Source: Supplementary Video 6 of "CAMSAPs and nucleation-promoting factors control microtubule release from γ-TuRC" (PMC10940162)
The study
The authors rebuild microtubule nucleation from purified proteins on glass. Gamma-tubulin-containing complexes (γ-TuCs, complete or partial rings that nucleate microtubules and can cap their minus ends) are combined with other microtubule regulators, including CAMSAPs, which recognise free microtubule minus ends.

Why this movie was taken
It is one example from the assays with CAMSAP3. There are no cells. Human γ-TuCs purified from HEK293T cells via GFP-tagged GCP3 (yellow) are fixed to the coverslip by an anti-GFP nanobody. The solution contains 25 µM porcine tubulin, about 2% rhodamine-labelled (cyan, microtubules), 80 mM KCl and 5 nM mouse CAMSAP3 labelled with Alexa Fluor 647 (magenta). Single merged panel, TIRF microscopy at 30 °C, one frame every 4 s for 10 min (printed clock 00:00 to 10:00 min). Scale bar 2 µm. Added arrows: yellow, γ-TuC; magenta, CAMSAP3; white with MT labels, microtubules.

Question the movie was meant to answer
With CAMSAP3 present, what happens over time to a γ-TuC, its microtubule and the CAMSAP3 signal?

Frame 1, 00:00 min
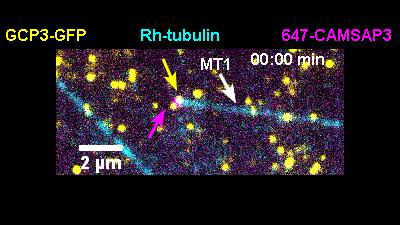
Each γ-TuC is a template: its γ-tubulins bind αβ-tubulin and start a microtubule, which grows from its plus end while the ring holds and can cap the minus end. CAMSAP3 recognises free minus ends through its CKK domain, which binds between protofilaments near that end, and in other work CAMSAPs stay on the lattice laid down as a free minus end grows slowly. A tightly capped end should therefore give CAMSAP3 little to bind. The experiment asks whether CAMSAP3 can nevertheless reach a γ-TuC-bound end, and whether the two then coexist or the microtubule comes away.

The surface carries many GCP3-GFP spots, most without a microtubule, as expected if few complexes nucleate at a time. MT1 has already formed: it runs from the marked γ-TuC for more than 7 µm and out of the field, so that complex probably sits at its minus end. CAMSAP3 is already there too, as a compact signal overlapping the GCP3 with no visible stretch along the lattice. The minus end is thus probably at least partly accessible, through an incomplete ring or a loosened contact, but diffraction-limited overlap cannot show whether the γ-TuC still holds it. A second microtubule crosses nearby with neither end identifiable.

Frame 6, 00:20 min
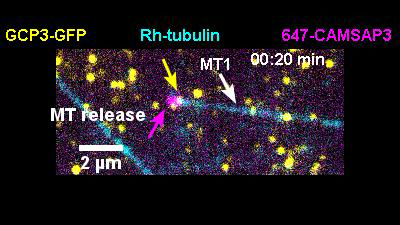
The γ-TuC is probably losing its hold on MT1's minus end while CAMSAP3 builds up there. For the first 12 s CAMSAP3 stays a faint, compact signal overlapping GCP3. By 16 s it is clearly brighter and broader, and at 20 s, when the authors mark release, its total signal has roughly doubled and it reaches about 0.5 µm past the marked γ-TuC, on the side away from the microtubule.

That direction is what an end freed from its template would give: it could add tubulin beyond the immobilised complex, exposing sites for more CAMSAP3. MT1's tubulin speckles do not shift along its axis, so the microtubule is not sliding past the complex. The outer edge of CAMSAP3 moves by about 0.25 µm in 8–12 s, quick for a minus end, so recruitment to a blurred spot probably adds to real growth. The GCP3 spot stays in place and MT1 has not moved off, so the frames support a loosening contact but do not yet show separation. CAMSAP3 was present before the marked release, consistent with it promoting detachment, though it could also simply be following an end already coming loose.

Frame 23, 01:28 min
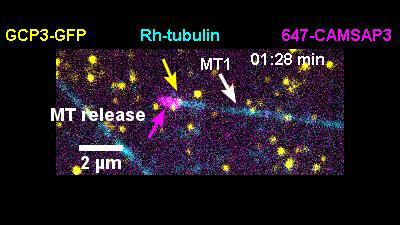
MT1's minus end is now probably growing free of its template, with CAMSAP3 binding the new tubulin and staying on it. The CAMSAP3 signal lengthens from a broad spot into a stretch of nearly 1 µm, blur included. Its outer end advances about 0.4 µm along MT1's axis away from the older lattice, mostly in the first 30–40 s, then little beyond frame-to-frame flicker.

The inner border stays at the γ-TuC, and CAMSAP3 does not spread along the older lattice, where only one faint, fixed spot sits about 4 µm away. MT1's tubulin speckles also keep their distance from the γ-TuC to within about 0.1 µm. A slide would have carried speckles and patch past the complex together, so tubulin must be adding at the freed end. The stall after the first burst could reflect CAMSAP3 stabilising a minus end, as reported in other work (PMC9998277), or ordinary variation in growth, and sparse tubulin labelling hides the new lattice beneath CAMSAP3.

The GCP3 spot remains, so release does not require the γ-TuC to leave the surface. MT1 has lost its cap, probably, but not its position; surface contacts along its length, or a side contact with the complex, may still hold it.

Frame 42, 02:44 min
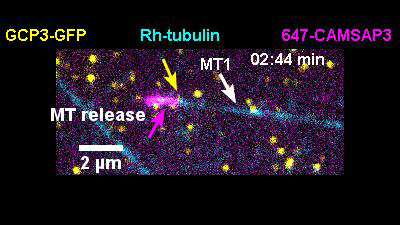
MT1's freed minus end grows again, and CAMSAP3 decorates the new lattice and stays on it. The CAMSAP3 stretch lengthens from about 1 to 1.6 µm as its outer end moves away from the γ-TuC. The end first rests until about 01:36, then advances at roughly 0.7 µm/min and almost stops after 02:32. The average is about 0.5 µm/min, or one 8-nm tubulin layer per second. In other work uncapped minus ends without CAMSAP grew at about 7 nm/s in 15 µM tubulin (PMC7280788), so this is an ordinary minus-end rate and does not by itself show whether CAMSAP3 slows growth.

CAMSAP3 near the γ-TuC persists while the far end extends, as expected if molecules bind at the growing end and are left behind on the lattice, though exchange cannot be excluded. The inner border stays at the γ-TuC, probably marking where the end was released. Older MT1 lattice gains no CAMSAP3 beyond the one fixed faint spot, and the crossing microtubule gains none, so CAMSAP3 is not simply coating any lattice.

MT1 keeps its path beside the γ-TuC, whose GCP3 signal looks weaker in the last frame, within the flicker and dimming of other spots. Release has thus uncapped MT1 without visible shrinkage from its minus end.

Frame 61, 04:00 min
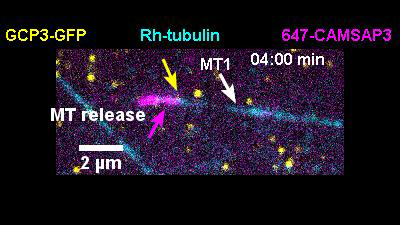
MT1's free minus end continues to lengthen, but unevenly. The CAMSAP3 stretch gains little net length until about 03:20, then its outer end advances roughly 0.3 µm by 03:48, making the stretch close to 2 µm. Averaged over the interval, that is about 0.25 µm/min, half the previous rate, so growth is less steady than my last note suggested.

At 03:08 the outer part of the stretch is tilted, and it is back in line by 03:20. It probably swings as a poorly anchored segment while MT1 stays held near the γ-TuC, so some of the apparent pause and catch-up may reflect this movement.

CAMSAP3 becomes brighter in the outer half than near the complex, probably because binding favours the younger lattice near the end while older molecules bleach or slowly leave. The inner border stays at the γ-TuC. GCP3 is clear again there until 03:48, so its earlier weakness was flicker, and the complex remains beside the microtubule it probably no longer caps.

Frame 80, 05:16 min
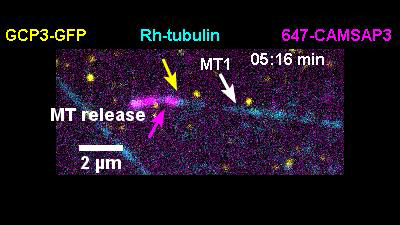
MT1's free minus end keeps growing in bursts. CAMSAP3's outer limit barely moves until about 04:48, then advances roughly 0.3 µm by 05:16, bringing the stretch to about 2.3 µm. The average stays near 0.3 µm/min, so CAMSAP3 does not block this end for long. Whether it slows growth cannot be judged without a CAMSAP3-free end beside it.

A CAMSAP3-poor gap sharpens within the stretch, about 0.8 µm from the γ-TuC, and works as a landmark. It keeps that distance while only the outer segment lengthens, and MT1's tubulin speckles do not move either, so tubulin is being added at the far end. Faint tubulin signal in the gap suggests a continuous microtubule. This lattice carried nearly as much CAMSAP3 as its neighbours until about 04:00 and has since lost a quarter to a third of it. The gap therefore does not record poor loading during growth; CAMSAP3 is probably leaving or bleaching there, or the lattice is lifting slightly from the surface.

GCP3 at the release site fades from about 04:00 and is no longer distinct by 04:40, but other spots are fading too, so bleaching cannot be told from departure. Beside the gap a GCP3 spot that was bright until about 03:00 shows again, so some complexes here go dark and return. It has no detectable effect on MT1.

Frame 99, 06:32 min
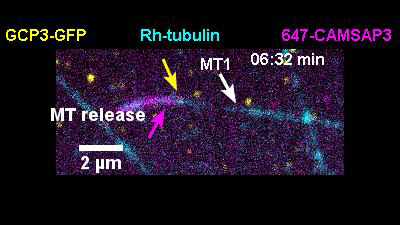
MT1's minus end keeps growing away from its former template. CAMSAP3's outer limit advances about 0.6 µm, making the stretch nearly 3 µm. At roughly 0.5 µm/min this is faster than in the last two intervals, while the inner border stays at the γ-TuC. The new segment becomes visibly curved, its tip roughly 0.8 µm off MT1's axis. Microtubules have persistence lengths of a few millimetres (PMC7382239), so thermal bending of 3 µm of intact lattice should move the tip only by about a tenth of that. Surface contacts, solution flow or an unusually pliant lattice near the release site are more likely.

CAMSAP3 on the outer segment flickers from about 06:08, dim in some frames and as bright as before at 06:28, then dim again at 06:32. Tubulin remains visible in the dim frames, so the lattice has not left the TIRF field, and a return within seconds is not bleaching. The CAMSAP3-poor gap stays about 0.8 µm from the γ-TuC, less distinct in some frames.

Another microtubule lies across MT1's older lattice from 05:56, and the crossing then shifts. Its appearance at full length within one frame points to drift from solution or a sideways swing, not local nucleation. It gathers no CAMSAP3 stretch, consistent with CAMSAP3's preference for minus-end-grown lattice.

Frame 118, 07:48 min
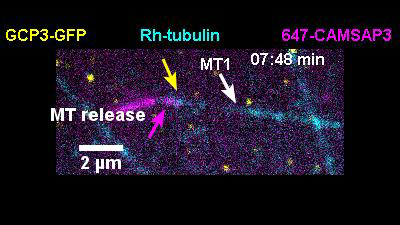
MT1's minus end remains stable and is probably still growing slowly with CAMSAP3 on its new lattice. The outer limit of CAMSAP3 advances by a few tenths of a micrometre, bringing the stretch to roughly 3.2 µm, although the label beside it makes the tip uncertain. CAMSAP3's inner border stays at the release site, where GCP3 is still not distinct.

CAMSAP3 is bright along the outer segment by 06:56, dims at 07:24–07:36 and is bright again at 07:48. Bleaching or lasting loss cannot explain such reversals. Tubulin does not dim in step, so the segment has not simply left the TIRF field; small movements during the exposures or exchange of CAMSAP3 could contribute. The CAMSAP3-poor gap persists about 0.8 µm from the γ-TuC, again favouring end growth over sliding, as do MT1's tubulin speckles, which stay where they were.

The outer segment goes from curved to straighter, consistent with a weakly anchored end. The crossing microtubule shifts back and forth along older MT1 lattice without gathering CAMSAP3.

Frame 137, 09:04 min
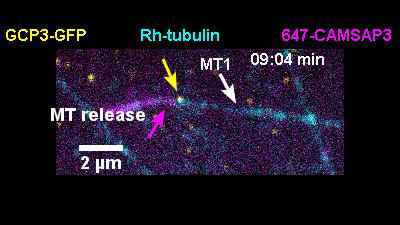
MT1's released minus end now behaves as a stable but loosely held segment, and any further growth is slow. CAMSAP3's outer limit gains at most a few tenths of a micrometre, leaving the stretch at about 3.4 µm, with the label and the segment's motion hiding the exact tip.

At 08:40 CAMSAP3 and tubulin nearly vanish together from the outer segment, while the part beside the γ-TuC stays visible. The stretch is back by 08:44, bright and then broad, and thin and curved at 09:04. Depolymerisation and regrowth of over 2 µm in seconds is implausible at this end's growth rate, so the segment probably swung out of the TIRF field and returned, pivoting near the release site.

GCP3 reappears at that site in brief flashes between 07:56 and 08:20 and then stays from 08:44, about as bright as at the start. Either the original γ-TuC had gone dark without being bleached, or it was lost or bleached and another complex from solution took the site; a few other spots also go dark and return, but most do not. CAMSAP3 still starts there, with the microtubule passing beside the site where it was released.

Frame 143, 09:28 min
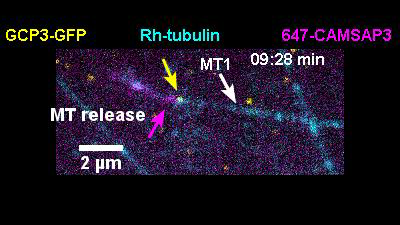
MT1's released minus-end segment pivots beside its former template without losing clear length. The outer segment broadens at 09:08, as if moving during the exposure, and almost disappears from 09:12 to 09:24. By 09:28 it has returned at a new angle, with its tip about 0.8 µm beyond MT1's axis on the opposite side, some 1.5 µm from where it last lay. CAMSAP3 now extends roughly 3.2 µm clear of the label; the faint tip may hide a little more, and no growth is resolvable in this interval.

Recovery of that length within one 4-s frame excludes shrinkage and regrowth, so the segment most likely left the TIRF field and swung back. Its base turns by well over 20°, whereas thermal bending of 3 µm of lattice with a persistence length of a few millimetres (PMC7382239) should amount to a few degrees. The lattice therefore probably has a pliant hinge or defect at the release site, or is pushed by flow. Compact CAMSAP3 beside the γ-TuC persists throughout, as does GCP3, placing the pivot at or very near the complex. What holds the lattice there is unresolved, perhaps a side contact with the γ-TuC or the surface. CAMSAP3 returning on the same segment suggests that it stays bound while the lattice moves, consistent with a stabilised minus end.

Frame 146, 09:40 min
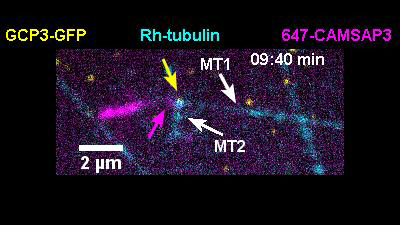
A second microtubule, MT2, now extends from the marked GCP3 spot at a steep angle to MT1, while MT1's CAMSAP3-bearing minus end persists beside it. The γ-TuC has probably nucleated again, which would mean that releasing MT1 leaves a template competent for another round. In the same study other γ-TuCs nucleate repeatedly from one spot, with CDK5RAP2 or chTOG added. Because GCP3 was missing here for minutes, a newly bound complex could also be the source.

MT2 shows faintly at 09:36, when tubulin brightens at the GCP3 spot, and clearly at 09:40, already about 1.5 µm long. Plus-end growth could hardly produce that in 4–8 s, so MT2 probably started earlier and swung into the TIRF field. Its origin at the GCP3 spot favours nucleation there, though a landed microtubule or an unresolved neighbouring γ-TuC remains possible. MT2 shows no clear CAMSAP3 stretch at that origin, as expected if its minus end is still capped.

MT1's outer segment fades, then returns at 09:40 swung back across its axis, with intense CAMSAP3 and between 3.6 and 3.8 µm long. Such rapid brightening again suggests closer contact with the surface rather than new binding.

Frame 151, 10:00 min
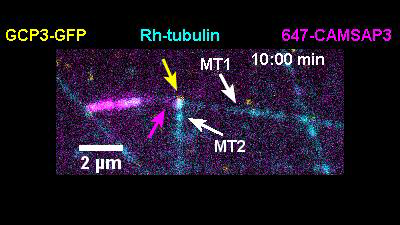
The GCP3 spot now carries a second microtubule while MT1's CAMSAP3-bound minus end persists, so release has probably left a usable template at this site. MT2 changes angle, most clearly at 09:48, while its base stays at the GCP3 spot, which supports tethering there over a chance landing. It appears to lengthen from about 1.5 to more than 3 µm and out of the field, mostly in the last frame. That is too fast for plus-end growth, so an already longer MT2 has probably settled into the TIRF field.

MT1's outer segment fades and returns twice, still swinging, and by 10:00 CAMSAP3 reaches about 4.2 µm from the γ-TuC. Older MT1 lattice keeps its speckles in place, so the gain is not a slide. It is faster than the earlier growth, and flattening against the glass probably reveals part of that length. The inner 1.5 µm looks faint mainly because the outer segment has brightened; CAMSAP3 there is only modestly weaker than a minute earlier, perhaps because that lattice arches off the surface.

MT2 gains no CAMSAP3 stretch. A mixed signal at its base could include CAMSAP3 on either microtubule, so a capped MT2 minus end is likely but unproven.

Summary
Γ-TuCs nucleate microtubules and can cap their minus ends, while CAMSAP3 binds exposed minus ends and the lattice grown from them. At 00:00 MT1 already extends from a γ-TuC, with compact CAMSAP3 at the junction. CAMSAP3 intensifies from about 00:16, and the authors mark release at 00:20. The CAMSAP3 stretch then lengthens away from the complex, to about 1.6 µm by 02:44, nearly 3 µm by 06:32 and 3.4 µm by 09:04, in bursts and pauses averaging roughly 0.3–0.5 µm/min. Its inner border stays at the γ-TuC and MT1's tubulin speckles stay fixed throughout, so MT1 grew from its freed minus end and retained CAMSAP3 on the new lattice, rather than sliding. From 08:40 the outer segment repeatedly fades and returns at new angles without lasting loss of length, so it probably swings through the TIRF field. GCP3 at the release site goes dark after about 04:00 and is steadily back from 08:44. At 09:36–09:40 MT2 appears from this spot, and by 10:00 both microtubules are present, suggesting that a γ-TuC there nucleated again.

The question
The movie answers partly. With CAMSAP3 present, MT1's γ-TuC-bound minus end becomes free and elongates, and CAMSAP3 accumulates on the new lattice without spreading along older lattice (00:20–02:44, 06:32). This part is clear, although sparse tubulin labelling often hides the lattice beneath CAMSAP3. The site probably nucleates MT2 (09:40, 10:00), but GCP3 was indistinct for over four minutes and MT2 was not seen starting, so the original complex and a replacement cannot be told apart. CAMSAP3 precedes the marked release, which fits CAMSAP3 promoting it, but one event cannot show cause. In the same study CAMSAP3 can sit at a γ-TuC-bound end for minutes without minus-end growth, and with chTOG but no CAMSAP3 a minus end can also grow past its γ-TuC. CAMSAP3 binding is therefore neither always sufficient nor always necessary for release. The growth rate is close to that of uncapped minus ends without CAMSAP in 15 µM tubulin, about 0.4 µm/min (PMC7280788), so this movie alone does not show that CAMSAP3 slows growth.

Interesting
First, MT1 stays beside its former γ-TuC and its new segment pivots there through well over 20°. Microtubules have persistence lengths of a few millimetres (PMC7382239), so thermal bending of intact lattice should give only a few degrees. A pliant hinge or lattice defect where growth resumed, or flow, is more likely. The pivoting is fairly certain, the hinge and the tether are guesses. Gentle flow, or bleaching marks on the lattice, with varied surface passivation could distinguish them.

Second, MT2 emerges about a minute after GCP3 returns, while MT1 is still there, and the signal at its base is mixed at 10:00. The template may be reusable, as the repeated nucleation with CDK5RAP2 or chTOG in the same study suggests, or a new complex may have bound. Reuse is plausible, a second CAMSAP3 cycle speculative. Longer movies of single, sparsely spaced γ-TuCs with a photostable GCP3 label and separate channels could test both.

Third, CAMSAP3 decoration is uneven: a gap about 0.8 µm from the complex develops from about 04:00 in lattice that was well decorated before. It therefore reflects local CAMSAP3 loss, bleaching or lifted lattice rather than poor loading during growth. I am unsure which. Washing out CAMSAP3, FRAP and brighter tubulin labelling on well-anchored microtubules would separate them.

